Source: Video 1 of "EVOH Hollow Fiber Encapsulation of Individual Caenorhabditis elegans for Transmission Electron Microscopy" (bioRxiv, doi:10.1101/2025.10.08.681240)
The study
A methods paper on preparing single C. elegans for thin-section electron microscopy by enclosing each fixed worm, or piece of worm, in a transparent hollow fiber. Six videos demonstrate the handling steps.

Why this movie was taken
It demonstrates the first step, worm cultivation and transfer by the pin-hook technique. Worms are wild type (N2), grown on agar plates (NGM) seeded with E. coli OP50. The tool is a fine steel insect pin (shaft 0.1 mm, tip 0.0125 mm) bent into a hook and fixed to a pipette tip; it is disinfected with 70% ethanol. Manipulations were done under a stereo dissecting microscope lit from below. No fluorescent marker is used. The movie has no caption. The first frame is a sketch-like bench view with a hand, dishes and a small tube, whose contents are not stated; the last is a microscope view. Adult worms are about 1 mm long and 50 µm wide. No scale bar, clock or playback speed is given.

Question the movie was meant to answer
How is a single live worm handled with a pin-hook, and how do the worm and the agar surface look during the handling?

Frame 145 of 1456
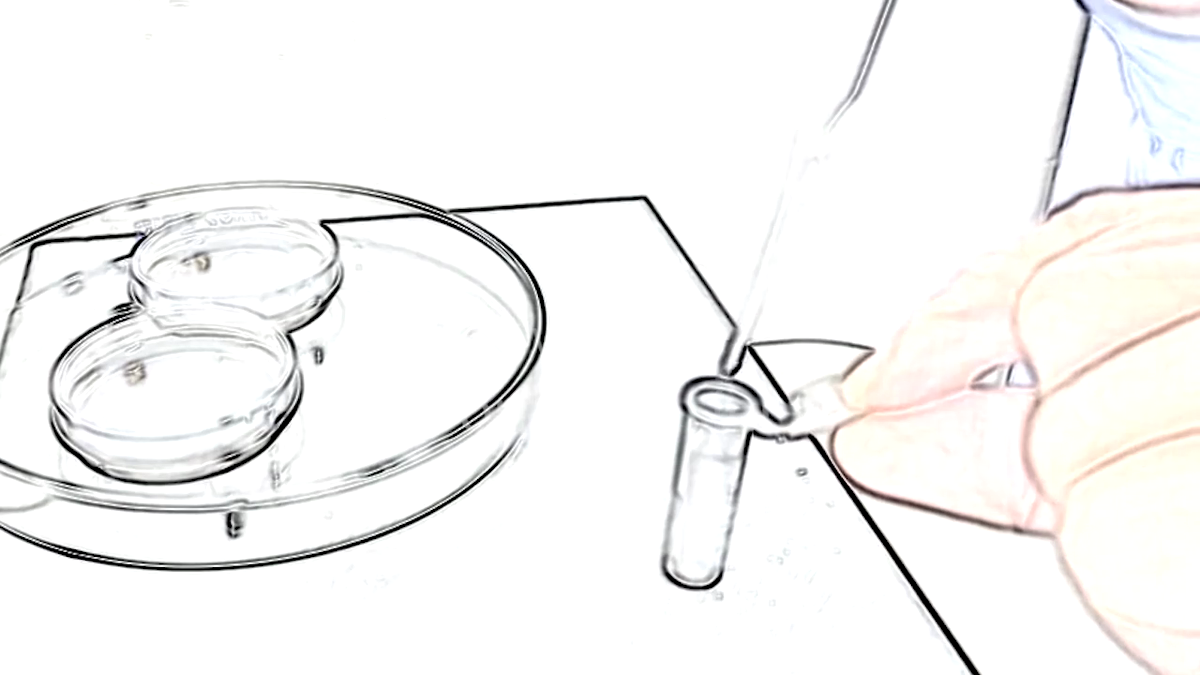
The system is a wild-type *C. elegans* adult living on agar, where it crawls through a lawn of OP50 and eats the bacteria with its pumping pharynx. Known biology explains both how it moves and why handling is delicate. Its body is a pressurised tube wrapped in a flexible collagen cuticle, and dorsal and ventral body-wall muscles contract alternately against that pressure to send bends along the body. A thin water film presses the worm onto the agar by surface tension, so it lies on its side and grips the surface, and a pin must overcome that adhesion to lift it. Touch receptor neurons beneath the cuticle normally make the worm reverse or speed away when touched. The handling will therefore test whether a fine hook can lift one worm without piercing its cuticle or tearing the agar.

For now, no worm is visible and nothing can be said about its behaviour; a millimetre-long animal would be lost in this sketch-like bench view. The two small dishes are probably the culture plates. A hand holds an open tube by its lid with a slender tool at its mouth, perhaps the pin-hook being disinfected in ethanol before it touches the worms, though the tube's contents are not stated.

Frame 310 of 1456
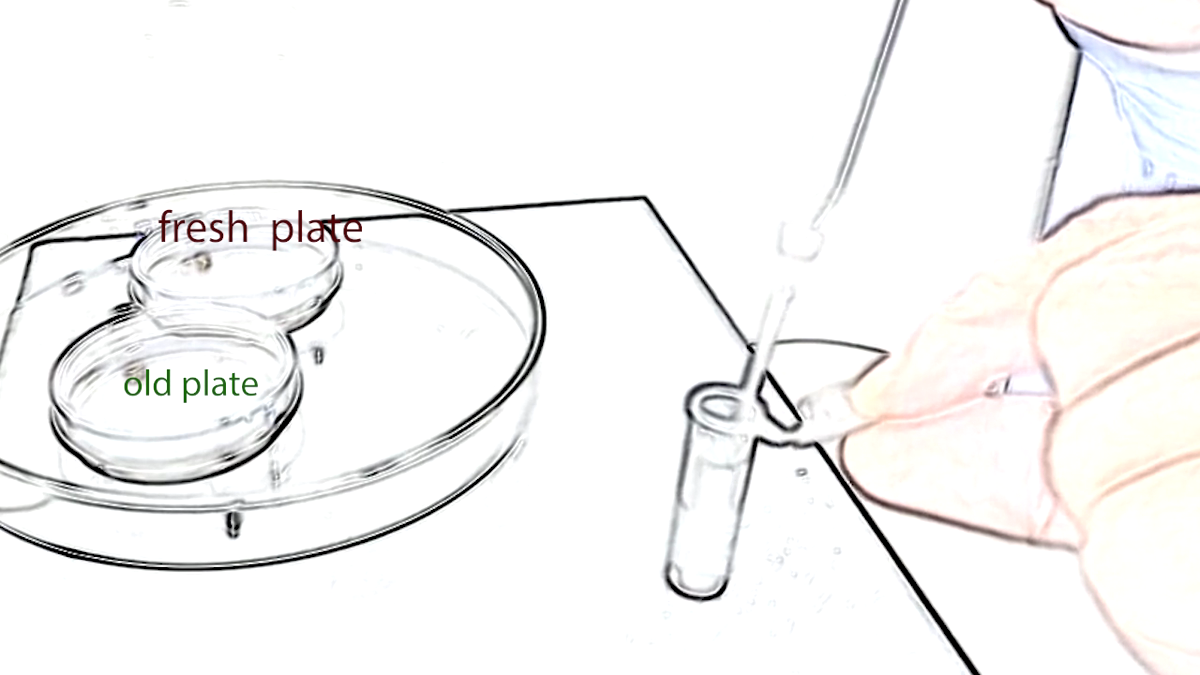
The worms remain out of sight, but the preparation now protects the ecosystem they will enter. The on-screen text confirms the earlier guess: the pin is being sterilised in 70% alcohol, and its holder now reaches into the tube mouth and stays there. Ethanol at this strength, with water present, disrupts membranes and denatures proteins, killing most vegetative bacteria and fungi, though not resistant spores. That matters because a contaminant carried on the hook could outgrow OP50 on the new agar and change the worms' diet. Leftover alcohol could also harm a worm, so the pin should dry before contact.

The dishes are now labelled "old plate" and "fresh plate", so the worm will presumably move from the first to the second. On old plates in general, worms deplete the lawn while progeny and ascaroside pheromones accumulate; starvation and crowding can push young larvae into dauer arrest. A fresh lawn would keep an adult feeding, but neither plate's condition can be judged here.

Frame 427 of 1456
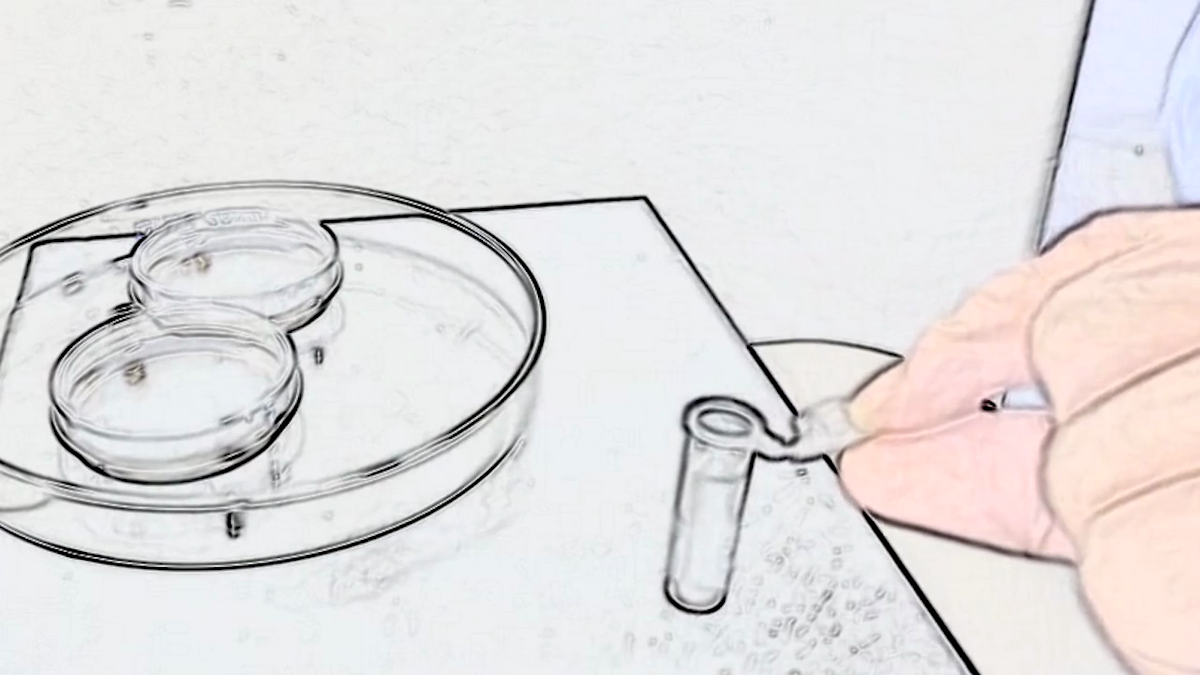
The worms and their bacterial lawn still cannot be seen, but the sterilising step has ended: the holder stays in the tube mouth, then lifts clear and leaves the view, while both plates sit untouched. Any microbes on the hook are now exposed only to the ethanol film that came out with it. That film should evaporate quickly from such a fine pin, although neither drying nor the tip itself is visible here.

Drying matters to the worm because ethanol acts on its nervous system as well as on contaminants. In other studies, ethanol opens the BK potassium channel SLO-1, which dampens neuronal excitability, and so slows crawling and egg laying. A trace left on the hook would probably be too little to sedate a whole adult, but could irritate or damage tissue it touches. The bench view cannot show whether the pin is sterile or dry; the worm's movement after contact would be a better, though indirect, check for harm.

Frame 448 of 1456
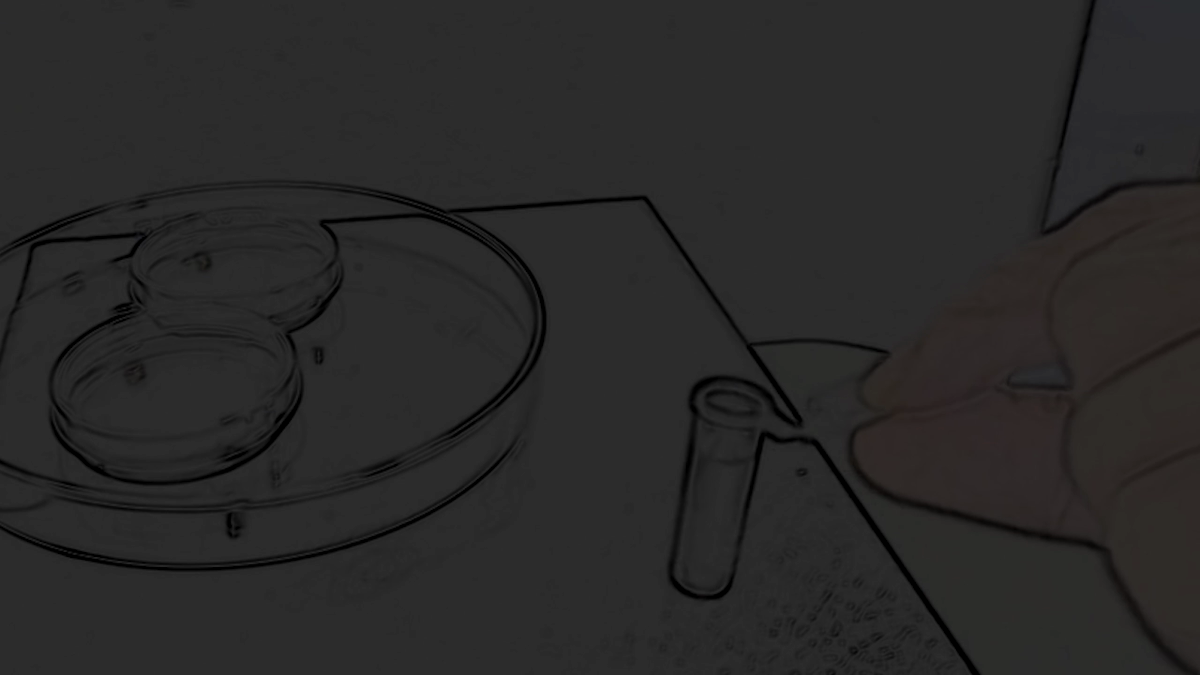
The worms and their bacteria show no visible response here, and the bench scene simply ends: the whole picture fades evenly towards black while both plates stay where they were and the hand holds the tube almost still. The even dimming, across dishes, bench and hand alike, points to an editing transition, not a change in the light reaching the animals. That matters because, in other work, *C. elegans* avoids short-wavelength light through the receptor LITE-1, yet this darkening should not be read as a stimulus.

The fade also hides how much time passes before the hook meets a worm. Ethanol may have finished evaporating during the cut, and worms on the old plate have presumably gone on crawling and feeding, but neither can be seen. The fade therefore leaves open both how dry the hook is and how active the worms are before contact.

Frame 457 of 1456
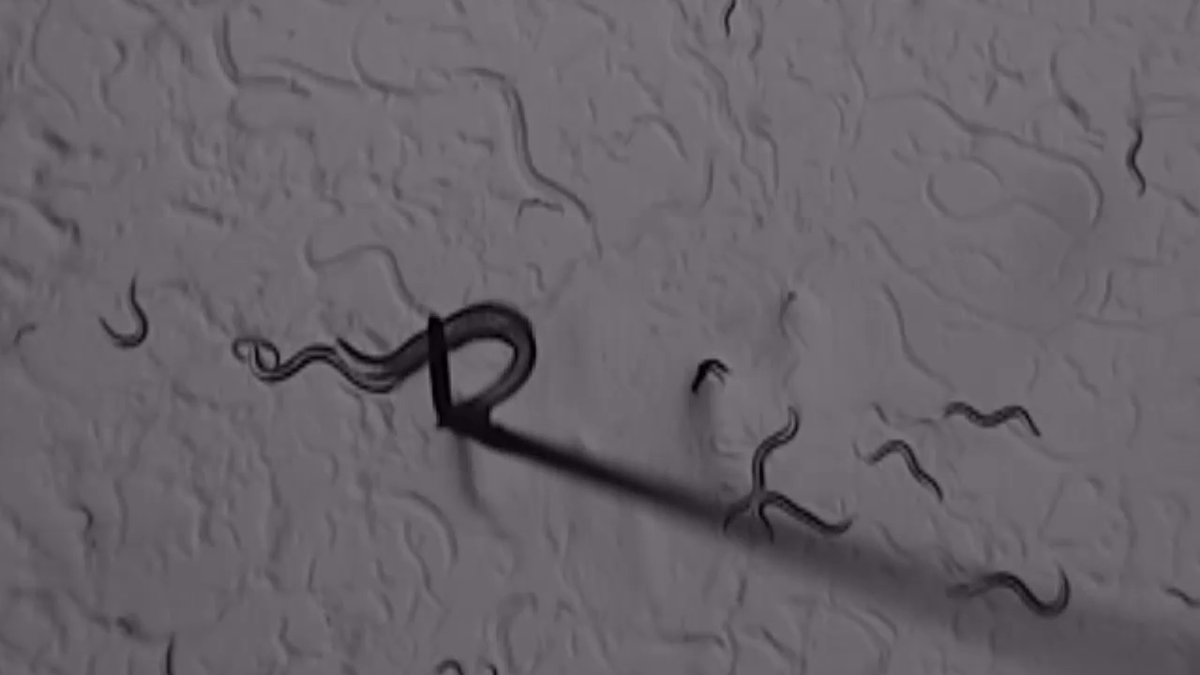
The worms come into view at last: a mixed-age population on a heavily travelled surface, with one large worm, probably an adult, already at the hook. Its thick body bends into a tight loop beside the pin with no obvious kink or break, as expected of a pressurised tube in a flexible cuticle. The pin may be holding that bend, or the worm's own muscles may be making it in an escape turn; this first view cannot separate the two, nor show whether the worm is lifted.

The much smaller, slender worms nearby are probably larvae, and at least one lies against or beside the adult's free end, so the hook could pick up unwanted passengers. Their sinuous postures fit ordinary crawling bends. The winding grooves are probably tracks pressed into the agar or lawn by worms held down by the water film. Larvae and tracks suggest the old plate, but do not prove that food has run out.

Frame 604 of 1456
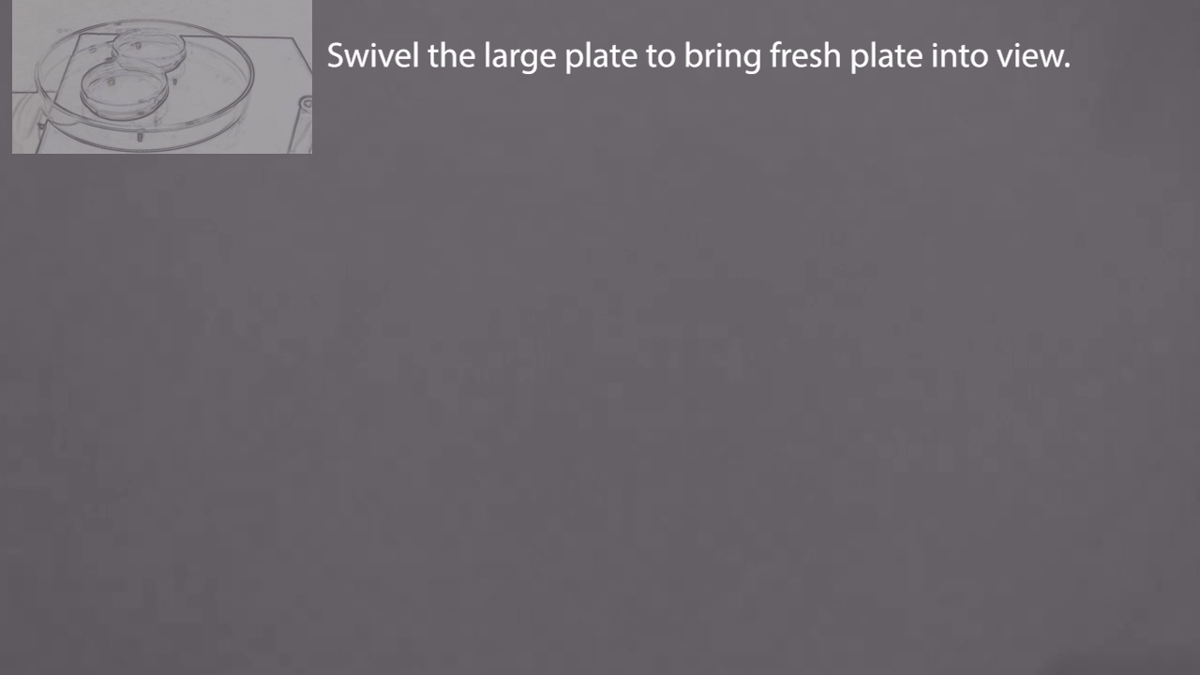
The adult has lost its grip on the agar and now hangs from the hook, but only after a second approach. The hook first backed off, and the loop sprang open into a C, so the steel had been helping to hold that bend. The freed end draws out into a whip, the tail; the other, blunter end has a pale stretch before the dark intestine, as expected of the head and its clear pharynx. The hook then slid under mid-body and lifted, with the tail and then the head coming off the agar, probably as the water film peeled away. In the rising blur the hanging part keeps changing its curve, which suggests muscle bending, though swinging cannot be excluded. No leak or kink shows, but a small puncture would be missed.

The smaller worm beside the adult stayed behind and kept changing posture, so it was not a passenger. One ridge at the pick site was already there, but the hook pressed a second, shallow one beside it on the way in; neither looks like a deep tear.

The plates are now being swivelled, and the featureless view cannot show the fresh lawn's condition. In air the worm's thin water film will be drying, so a short transfer matters.

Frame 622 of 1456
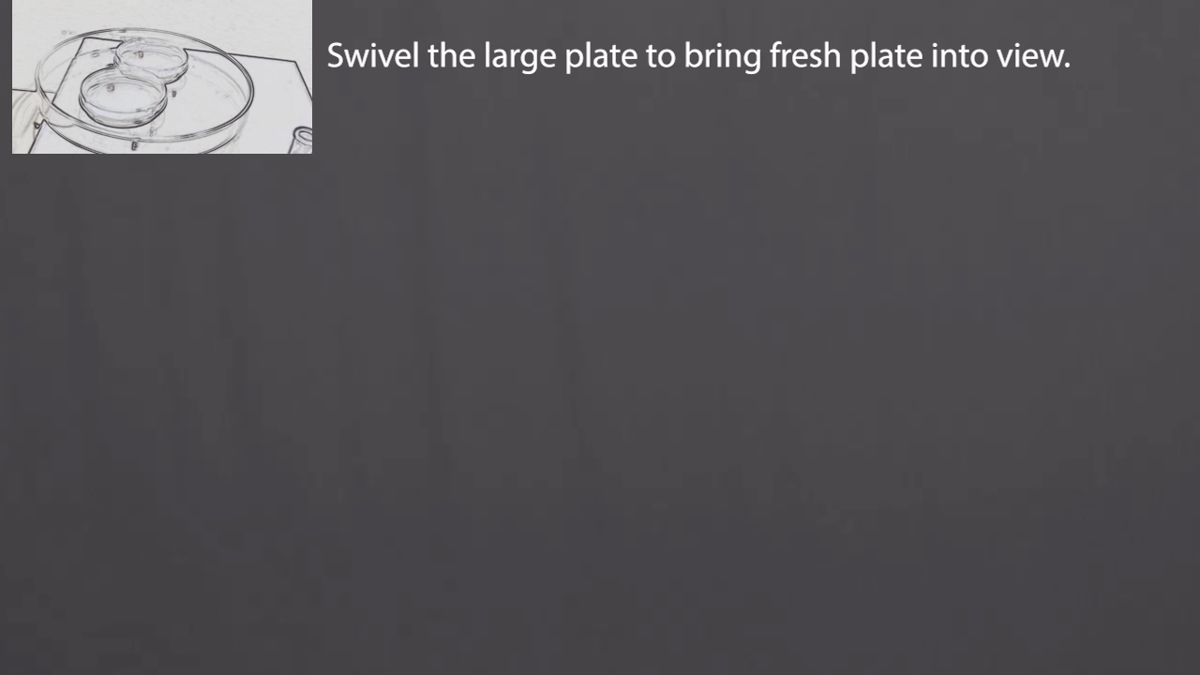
The hooked adult is still in transit and out of view, so its movement and survival in air cannot be judged. Broad, blurred dark bands sweep past and give way to a nearly even field, which fits plate rims crossing the view during the swivel. The light swings are therefore not a change in the worms, and the brief dark smudge is too defocused to call an animal. The faint streaks at the end cannot be identified as lawn or tracks.

The main risk to the adult is still water loss through its thin cuticle. In other work, dauer larvae can survive severe drying by making trehalose, while adults cannot, so the adult depends on reaching moist agar soon. Worms still on the plates may sense the motion: in tap experiments, touch receptor neurons detect plate vibration and trigger reversals. Whether this smooth swivel is strong enough to do so is unknown.

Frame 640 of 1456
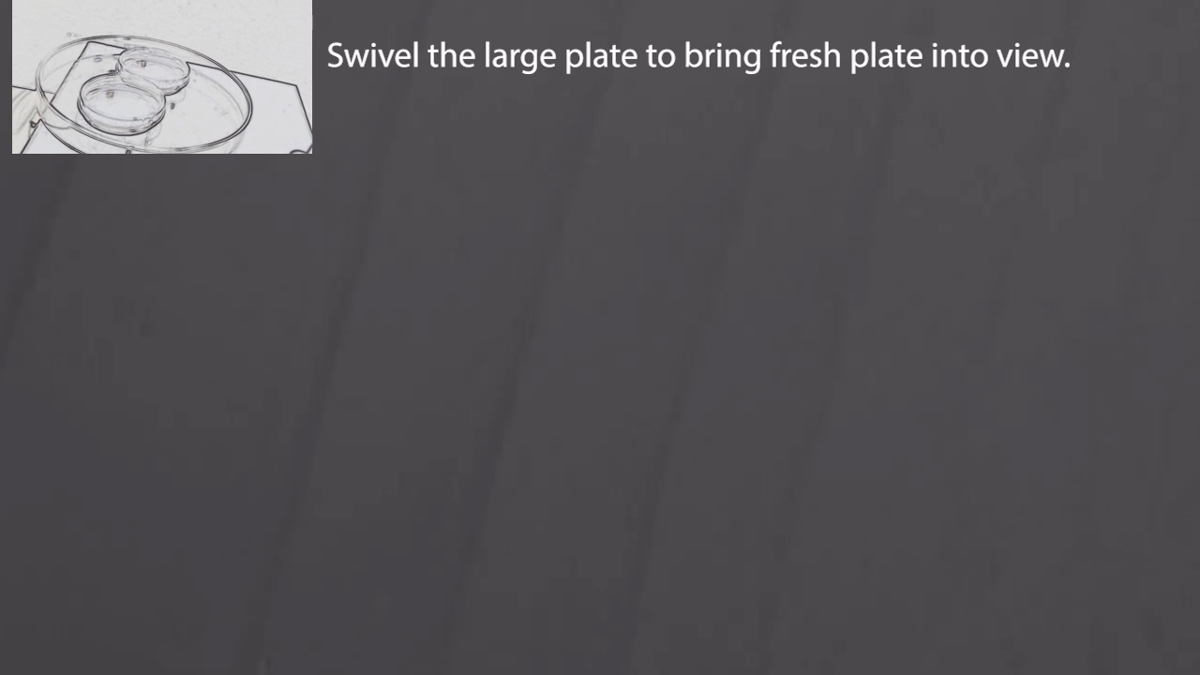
The fresh plate's surface is probably coming into view, and it shows no worms and none of the winding tracks that covered the old plate. Instead, faint, nearly straight dark lines sharpen across the even field and lean over between views, as they would if they belonged to the turning plate. Crawling worms press sinuous grooves that cross one another, so these broad parallel lines are unlikely to be tracks. They may be strokes left when OP50 was spread, or ripples in the agar or dish; the view cannot decide between them.

If they are bacterial streaks, food awaits the adult. OP50 is a uracil auxotroph, which limits its growth on NGM and keeps the lawn thin enough for worms to be seen, so a faint lawn could still feed it. The adult itself remains out of view, and its condition on the hook is still unknown.

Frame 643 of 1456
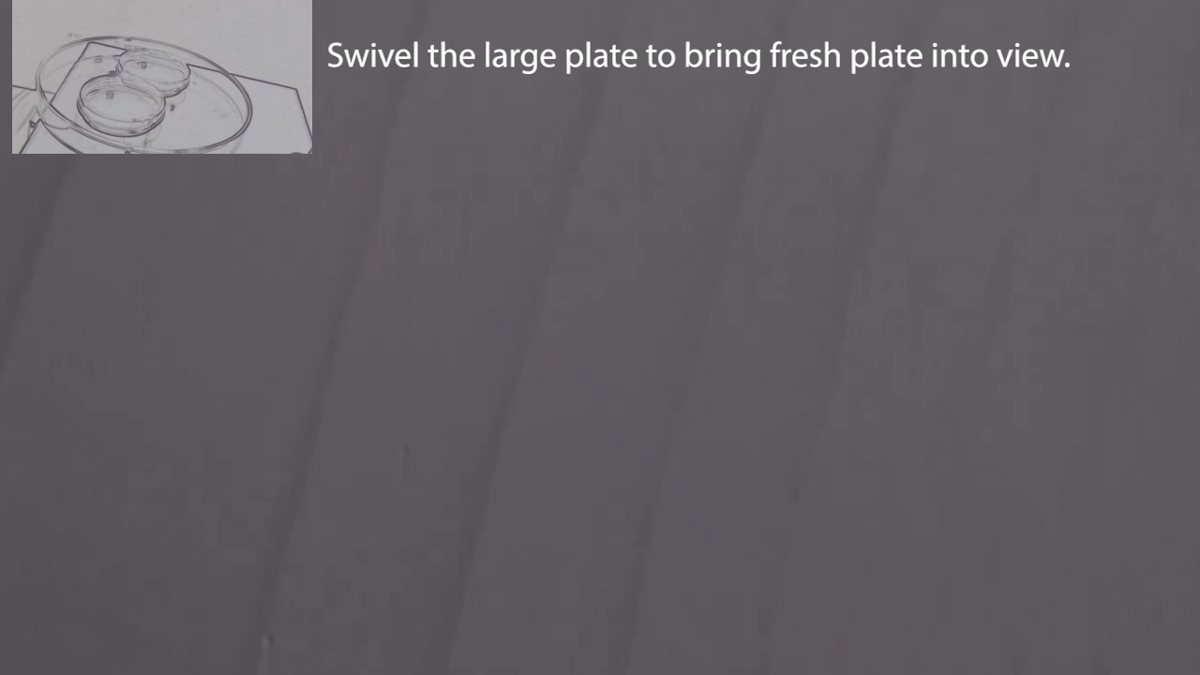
The fresh plate's surface has not visibly changed in these few frames and still shows no worms. The broad straight lines hold the same positions, so the swivel has probably paused or ended. The lines are as consistent with OP50 strokes as with ripples in the agar or dish, so whether the adult has food waiting remains open. The hooked adult is still out of view, and its drying continues to be a risk that cannot be judged.

The surface view brightens while the bench inset dims, which suggests an editing fade and should not be read as a light stimulus to the animals. Two tiny marks are now clearer on the surface, but they are far too small for an adult. They could be pits or debris; eggs, about as long as an adult is wide, cannot be identified at this contrast.

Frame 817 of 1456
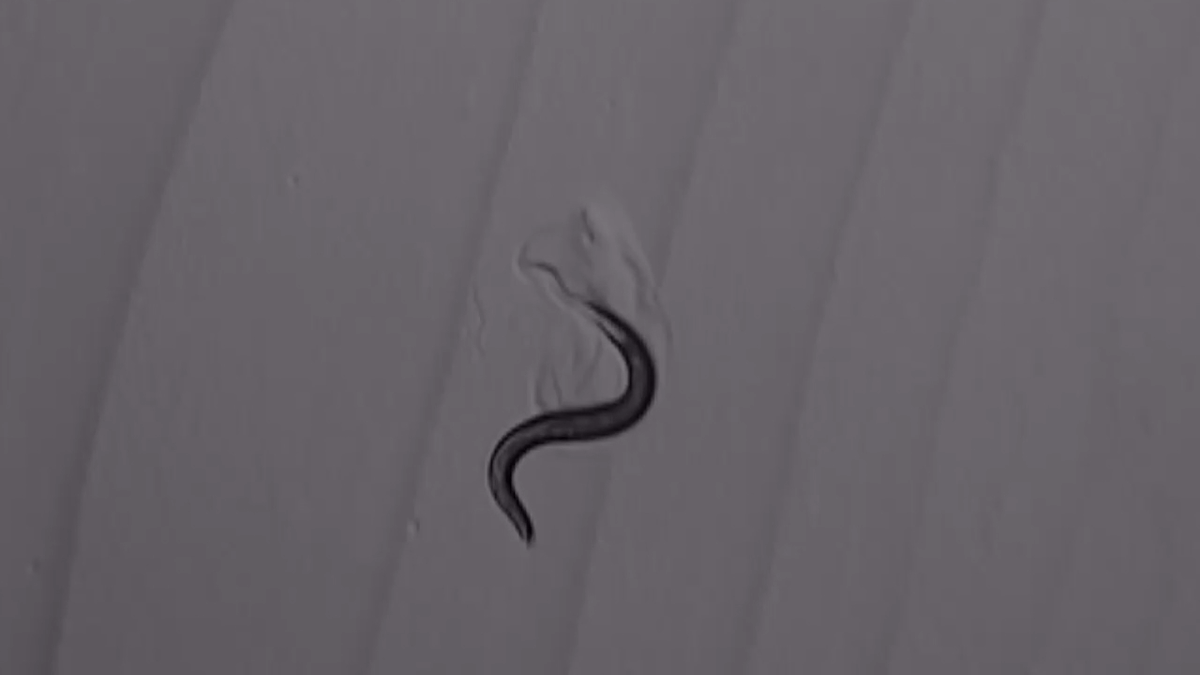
The adult has survived the transfer and is crawling on the fresh plate, so its muscles and motor circuit still work. The first sign came on the hook: part of the body was wound round the steel, while the free end swung from one side to the other and curled, far more than the hook itself moved. It touched down with one end still caught against the shaft and was free once the pin lifted away. The agar's water film probably recaptured it, its surface tension outpulling the worm's hold on the slim hook.

The freed worm held an S-shape, then one end pushed out into new bends while the other withdrew along the same curve. The large bend stayed nearly fixed on the agar as the body slid through it, leaving a narrow groove: true undulatory crawling, not dragging. The withdrawing end carries a pale stretch, about an eighth of the body, that stops sharply at the dark intestine, like the head end seen at the pick; the leading end has none. The adult is therefore probably backing away, a reversal driven by A-type motor neurons, though the tail's whip is not resolved here and forward escape cannot be ruled out.

This coordination argues against severe drying, ethanol sedation or major injury. Shallow ridges mark the landing site, with no obvious deep tear.

